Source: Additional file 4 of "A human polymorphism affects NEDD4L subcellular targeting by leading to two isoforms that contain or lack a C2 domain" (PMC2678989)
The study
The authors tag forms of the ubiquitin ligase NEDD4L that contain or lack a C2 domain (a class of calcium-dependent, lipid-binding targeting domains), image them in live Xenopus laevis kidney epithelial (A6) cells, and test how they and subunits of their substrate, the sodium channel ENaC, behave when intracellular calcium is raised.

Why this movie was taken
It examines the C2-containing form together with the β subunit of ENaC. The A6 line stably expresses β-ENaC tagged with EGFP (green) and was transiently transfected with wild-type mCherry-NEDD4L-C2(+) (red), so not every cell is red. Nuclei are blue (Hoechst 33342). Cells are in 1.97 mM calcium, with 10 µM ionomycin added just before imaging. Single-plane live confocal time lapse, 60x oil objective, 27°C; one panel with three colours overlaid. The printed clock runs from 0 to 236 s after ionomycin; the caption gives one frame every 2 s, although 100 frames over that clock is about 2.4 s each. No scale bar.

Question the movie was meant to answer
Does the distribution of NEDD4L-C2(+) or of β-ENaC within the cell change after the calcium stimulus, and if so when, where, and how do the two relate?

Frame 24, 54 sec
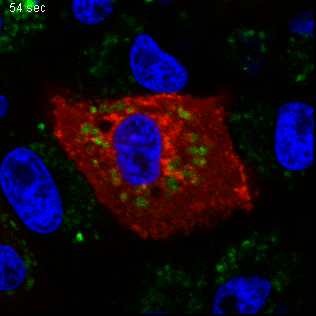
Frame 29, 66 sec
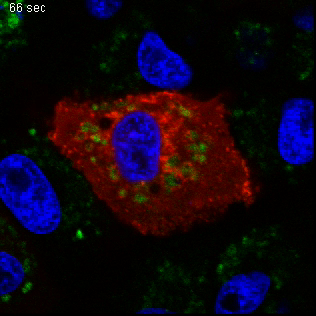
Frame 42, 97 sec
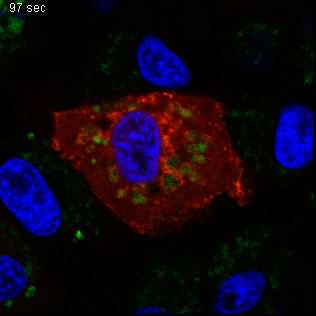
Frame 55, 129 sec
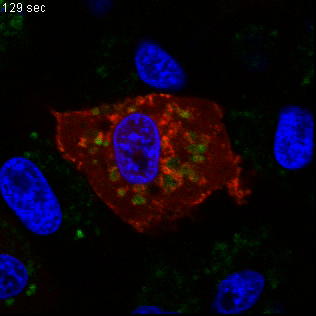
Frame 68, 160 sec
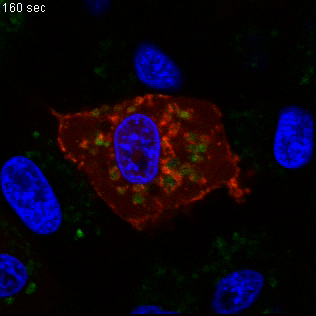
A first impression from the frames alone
Ligase signal enters the nucleus well after membrane recruitment, then holds a fixed ratio to the cytoplasm. Frames show a nucleus nearly free of mCherry at first. It fills after the main membrane move is over, peaks near 140 s, and leaves ligase-poor, nucleolus-like patches. Its border is sharp and neighbour nuclei stay dark, so blur or Hoechst spill-over fits poorly. Established knowledge: tagged full-length NEDD4L is too large to cross nuclear pores freely. Inference: calcium opens the barrier, blocks export, or a protease such as calpain frees a small mCherry fragment. The lag of tens of seconds after recruitment suggests a separate, slower process than C2 binding.

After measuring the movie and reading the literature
Cytoplasmic ubiquitin ligase signal enters nucleus after ionomycin
About a minute after a calcium ionophore, the red tag of a ubiquitin ligase that had been largely shut out of the nucleus fills it to near the level of the surrounding cytosol; this is clear in one of three filmed cells and likely, but mixed with focus change, in the other two.

First, what cannot be tested here: there is no time lapse without ionomycin, no inert marker, no z-stack and no stimulated blot. So calcium dependence and mechanism are open.

NEDD4L with a C2 domain is cytoplasmic at rest; with its tag it should be roughly 140 kDa (established knowledge; Figure 2F agrees). The movie follows its move to membranes, and the red channel shows a second event.

In the main cell, cytosolic red drops at about 20-43 s as ligase binds membranes. Nuclear mCherry is lowest, 17 grey levels, at 47-59 s, then reaches 37 at 131-143 s while cytosol and whole-cell red both fall. The nucleus-to-cytosol ratio goes from 0.30 to 0.90, half-rise 107 s, then sags to 0.77. The 'fixed ratio' of the first reading is only approximate.

A smaller bump near 24 s is a focus artefact: signal grades inward from the border. The later signal is flat inside the border, with holes over Hoechst-poor patches, probably nucleoli. Untransfected nuclei stay below 1 grey level. I therefore accept entry in this cell.

The other two cells agree in direction but are not clean. With alpha-ENaC the ratio goes from 0.15 at 60 s to 0.76 at 240 s, yet the plane slides toward the nuclear surface over the same interval. With catalytically dead C943A it rises from 0.32 at 160 s to about 1.1 at 240 s, while the nucleus shrinks in view; earlier, a focus jolt alone gave 1.29. The count is thus 1 of 3 clear and 2 of 3 suggestive, and I do not claim independence from ligase activity.

Two mechanisms remain: loss of nuclear exclusion (about 45%) or release of a small mCherry piece (about 35%). The rise is more gradual than one sudden opening predicts, and in Figure 4C an EGFP-tagged nucleus is still dark at 90 s. Small pieces could enter, since EGFP and EGFP-C2-only sit in the resting nucleus. Coarsening of Hoechst texture coincided with entry in the main cell but not in the C943A cell.

The passages, figures and scheme I examined do not mention nuclear entry, and overlays in Figure 5 hide it. Additional file 2 shows faint nuclear green in two of six panels, unremarked. The nearest paper opened reports calpain-damaged nuclear pores in motor neurons. What is left is a fast, single-cell-clear instance of a known kind of failure. It warns against reading nuclear ligase signal under ionomycin as regulated signalling.

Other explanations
1. Calcium-activated protease frees a small mCherry piece (about 35%). FOR: gradual rise; EGFP alone and EGFP-C2-only occupy the resting nucleus (Figures 2C, 4D); the nuclear pool stays diffuse while other signal is on membranes, whereas by eye EGFP-C2-only leaves the nucleoplasm after calcium (Figure 4F, one cell), so the entering species may lack a working C2. AGAINST: N/C near 0.9 would need nearly all residual soluble protein to be fragment; the only blot (Figure 2F) is unstimulated and mostly full-length with faint smaller bands, and a pre-existing free tag would already be nuclear; no calpain cut of NEDD4L surfaced in checks. The actual tag position of the mCherry constructs is taken from their names.
2. NEDD4L-specific change in import or export (about 10%). No direct test found. S5's 1.17 does not exclude it.
3. Out-of-focus cytosol or z-drift as sole cause (about 10% main cell; much higher for S3 and S5). It explains the 20-35 s bump and can explain part or all of S3. It fits the main cell's flat plateau and Hoechst-matched holes poorly. No z-stack exists.
4. Hoechst or codec spill-over, gain change: rejected (neighbour nuclei under 1 grey level).
5. Phototoxicity or dying cell, not calcium: not excluded; overlaps with the best guess.

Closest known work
Nearest opened: PMC5206745 (passages): calpain cleaves nucleoporins and nucleocytoplasmic transport is disrupted in motor neurons with calcium-permeable AMPA receptors. Same: calcium-linked loss of nuclear transport control. Different: chronic, neurons, immunostaining, no ligase. What is left as new is only the case: tagged NEDD4L-C2(+) signal entering the nucleus about 1-2.5 min after ionomycin in one A6 cell clearly.
PMC2678989 (opened): same movies; membrane and vesicle recruitment, not nuclear entry. PMC3377674 (passages opened): ionomycin neither provoked nor inhibited nuclear envelope breakdown in starfish oocytes; a result against gross envelope rupture, though pores were not measured in the passages read. PMC11612235 (opened by keyword): NEDD4L activation by curved membranes; the keywords gave no ionomycin or nuclear-entry result.
Abstract or title only, not opened: PMC10376917 (hexanediol lets a 177 kDa reporter into yeast nuclei), PMC10476967 (caspase-trimmed pores lose export and cytoplasmic proteins collect in nuclei), PMC5849316 (CacyBP/SIP nuclear translocation with ionomycin in colon cancer cells), PMC12034931 (Cav beta2e leaves the membrane and spreads over cytosol and nucleus), PMC3694102 (divalent cations and chromatin compaction).

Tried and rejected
Hoechst spill-over: neighbour nuclei under 1 grey level. Bleaching or gain: total red falls as nuclear red doubles. Blur as whole cause in the main cell: disfavoured by flat profile and Hoechst-matched holes; accepted for the 20-35 s bump; not excluded in S3. One sudden opening: imperfect fit. Link to chromatin coarsening: matched in the main cell (half-times 112 and 107 s) but absent in S5, so not claimed. Independence from ligase activity: rests on one confounded C943A cell, so not claimed. Passive equilibration without overshoot: S5 reached 1.17, so not claimed for all cells. In a check S5 tracking jumped between nuclei and is discarded (re-measured). Two of four fixed cytosol patches in a check left the shrinking cell and are not used; the edge column of a check was empty. Main-cell nuclear green rises only 0.3 to 1.5 grey levels, too little to test EGFP release. The first version of this report carried one PMC number that no search had returned; it has been removed.

